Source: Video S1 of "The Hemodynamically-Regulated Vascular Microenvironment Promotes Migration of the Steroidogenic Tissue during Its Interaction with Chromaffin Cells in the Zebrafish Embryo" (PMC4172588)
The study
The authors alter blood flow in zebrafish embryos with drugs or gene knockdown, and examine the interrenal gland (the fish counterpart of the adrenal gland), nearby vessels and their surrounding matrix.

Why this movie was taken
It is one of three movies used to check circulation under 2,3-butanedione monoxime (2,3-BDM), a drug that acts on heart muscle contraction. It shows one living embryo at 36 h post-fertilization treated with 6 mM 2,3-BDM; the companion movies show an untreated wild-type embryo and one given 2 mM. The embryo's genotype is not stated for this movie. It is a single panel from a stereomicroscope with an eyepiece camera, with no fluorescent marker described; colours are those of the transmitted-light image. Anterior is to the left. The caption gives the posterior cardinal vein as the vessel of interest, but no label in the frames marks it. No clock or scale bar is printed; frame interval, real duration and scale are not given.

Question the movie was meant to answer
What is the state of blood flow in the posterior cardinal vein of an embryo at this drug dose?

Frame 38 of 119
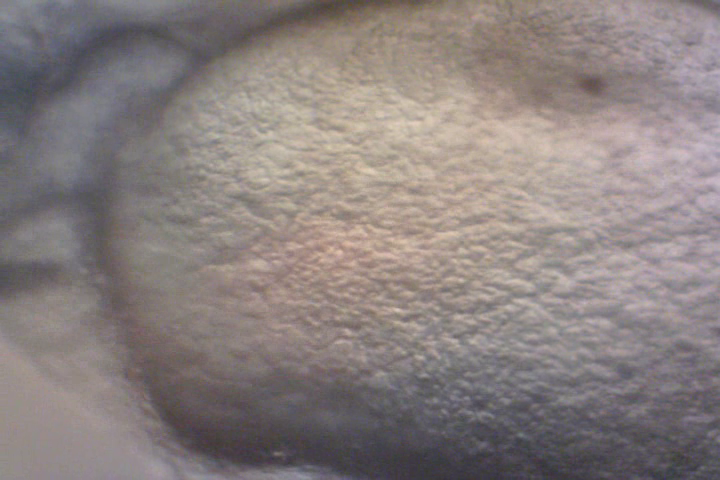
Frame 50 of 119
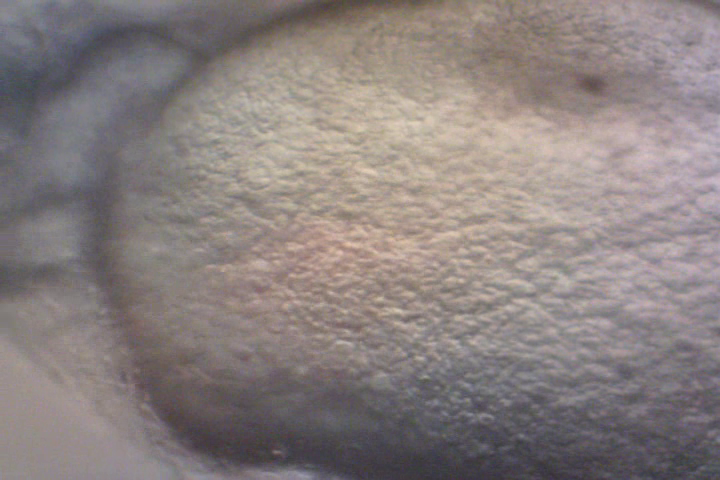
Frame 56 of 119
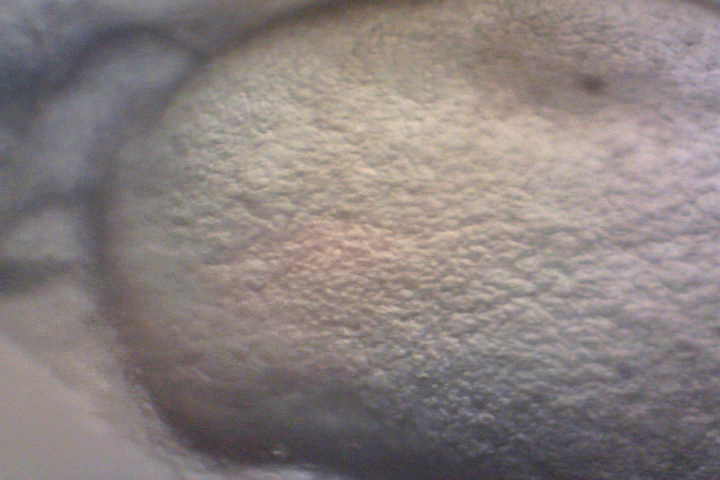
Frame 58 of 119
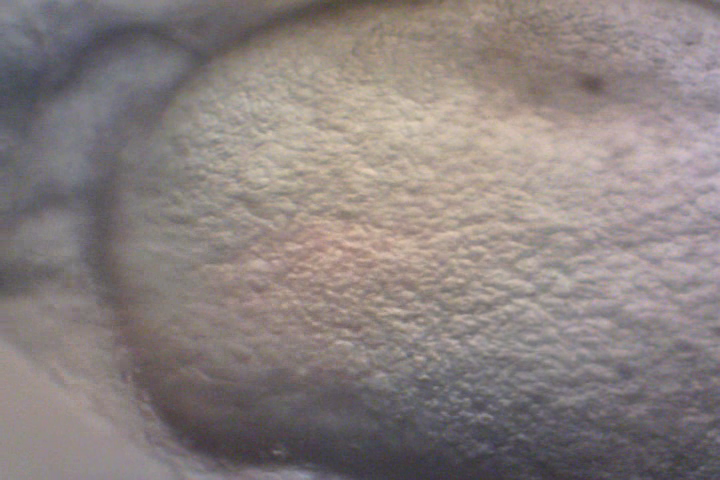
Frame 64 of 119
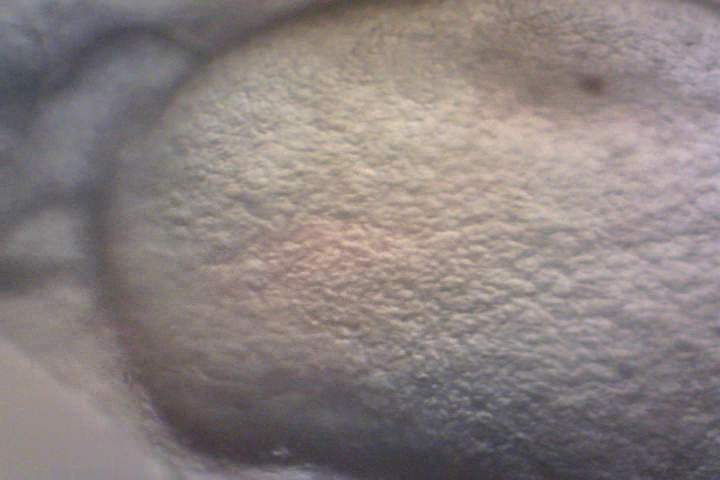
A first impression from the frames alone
Residual one-way creep of probable blood under the reversible rocking at 6 mM. Seen: when frames in the same released phase are compared (38 with 50, 66 with 80, 104 with 110), grain in this band lies slightly farther ventral each time, while yolk on either side keeps its place. The total is under about one grain on average and one or two for the fastest features. Inference: the grain is erythrocytes in the common cardinal vein, and venous return is almost but not completely stopped. This matters because the dose would otherwise be scored as no flow, and endothelium could still feel slight shear or cyclic strain. A weakly moving, valveless embryonic heart could ratchet blood forward slightly each stroke. Slow drainage of a slack vein or passive settling of cells would give the same creep without pumping.

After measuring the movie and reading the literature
Blood still creeps in supposedly flow-blocked fish embryo
In the one zebrafish embryo filmed to show that a heart drug completely stops flow, what is probably blood in the large vein over the yolk still rocks to and fro with the tissue and creeps slowly toward the heart.

What cannot be tested comes first. This is one embryo, with no blood label, no clock, no heartless control filmed the same way and no turned embryo. The movement can be measured; its cause is inferred.

The movie was published to show that 6 mM 2,3-BDM completely blocks venous flow. To the eye the yolk merely rocks. After subtracting fixed texture, a fan-shaped bed on the yolk shows one-way creep: 8 of 8 vein patches advance 5.5 to 11.1 px over frames 21-119. Of 70 grid patches in the bed, 51 move more than 1 px at lag 20, all ventrally; 14 are not coherent. Outside it, only 1 of 77 left-yolk and 4 of 96 right-yolk patches are coherent, although artificial texture moving at the same speed with bed-like contrast is recovered in 72 and 96 of these. The speed is about 0.10 px per frame, similar in both rocking phases. The first reader's frame pairs would not have proved it, since control yolk scatters as much, and part of the lower bed shows rocking but no drift.

Wild-type and 2 mM embryos show obvious flow in the same kind of bed and a similar direction, which makes blood in the common cardinal vein the likely identity. The 2 mM median over trackable patches is 0.69 px per frame, so this creep is at most about one seventh of that if frame rate and magnification match. Slow yolk shift exists in the 2 mM movie, mostly the other way.

Is the heart driving it? The grain moves with the rocking phase (r = 0.73, 45 intervals), and still does when local tissue motion is removed: +9.6 px on release, -6.6 px on pull, +5.4 px between. This to-and-fro with a net gain suits a weak, valveless pump, and the authors report only a 53% fall in heart rate. But much of the gain falls between phase changes, so drainage with superimposed rocking remains possible. The rate rises and falls rather than decaying, which speaks somewhat against drainage. Convergence toward the heart speaks against settling.

The paper calls this cessation and complete blockage. None of the figures I opened, including those with 2,3-BDM embryos, plots flow. The nearest earlier study also scored flow as abolished at 6 mM and above. I found no report of residual creep. For a beating heart this is unsurprising, but for this embryo "complete blockage" should read "very low flow". It does not overturn the gland results, which also rest on tnnt2a knockdown. Labelled red cells at 6 mM beside tnnt2a morphants would decide the cause.

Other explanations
1. Passive drainage or emptying of a slack vein, with rocking superimposed (about 17%). For: slow, toward the heart, and much of the gain occurs between phase changes. Against: rate rises then falls (0.07, 0.12, 0.14, 0.07 px/frame), not a steady decay. Not excluded.
2. Gravity settling (about 6%). Against: in a stereomicroscope gravity should lie near the optical axis (inference), so settling should spread outward from the yolk top; the motion converges. Untested by turning the embryo.
3. Slow yolk deformation, stage or focus drift (about 4%). For: slow yolk shift does occur in the 2 mM movie, where 17 of 62 coherent left-yolk patches moved more than 1 px at lag 20, but only 1 of them ventrally. Against: in the 6 mM movie surrounding yolk and tissue between strands do not share the drift.
4. Compression or repeated frames (about 2%). For: visible quality jump near frame 48. Against: tracks run on both sides of it, and artificial texture is recovered at the right speed while untouched yolk is not coherent.
5. Migration of cells over the yolk (about 1%): too fast (inference; no clock).

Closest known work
PMC406391 (opened in passages; inferred to be the source's dose reference 46): nearest. 2,3-BDM from 24 to 48 hpf; "blood flow was abolished in all embryos" at 6 mM or higher, while 58% of 74 still formed endocardial rings. Same drug, species and dose; no residual creep described in the passages read. What is left as new: measured one-way creep of probable venous blood at 6 mM in one embryo.
PMC2773122 (opened in passages): quantifies reversing flow in the valveless zebrafish heart and its dependence on heart rate. Same idea of to-and-fro flow with net gain; differs by site (AV canal) and drug (lidocaine).
PMC4172588 (source, opened): claims complete blockage.
PMC2664803 (not opened, abstract): stereomicroscope video of vessel flow to time the heartbeat.
PMC8060465 (opened): flow-elimination paper by abstract; no match for BDM, monoxime or residual.
PMC8977097 (not opened, abstract): reduced-flow conditions.
My title-and-abstract searches found no report of residual creep at 6 mM; a remark in a full text could be missed.

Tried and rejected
The reader's frame pairs and long single pairs: too noisy or dominated by fixed texture.
Raw kymographs: creep mixed with fixed texture; background subtraction made it clear.
Frame shuffling as the only null: too easy to pass, so I added outside-bed patches and artificial moving texture.
Lag 20 in the other movies: wild-type flow is too fast to follow (1 of 180 bed patches coherent) and 2 mM mostly so (24 of 108), so only short lags serve there.
Pure ratchet: not accepted, because much of the gain falls in intervals without phase change.
Oscillation as mere tissue rocking: subtracting local flow leaves it; tissue between the strands moves in the opposite vertical sense (r = -0.64), so subtracting that tissue exaggerates the swing and I do not rely on it.
Heart rate: undersampled, not claimed.

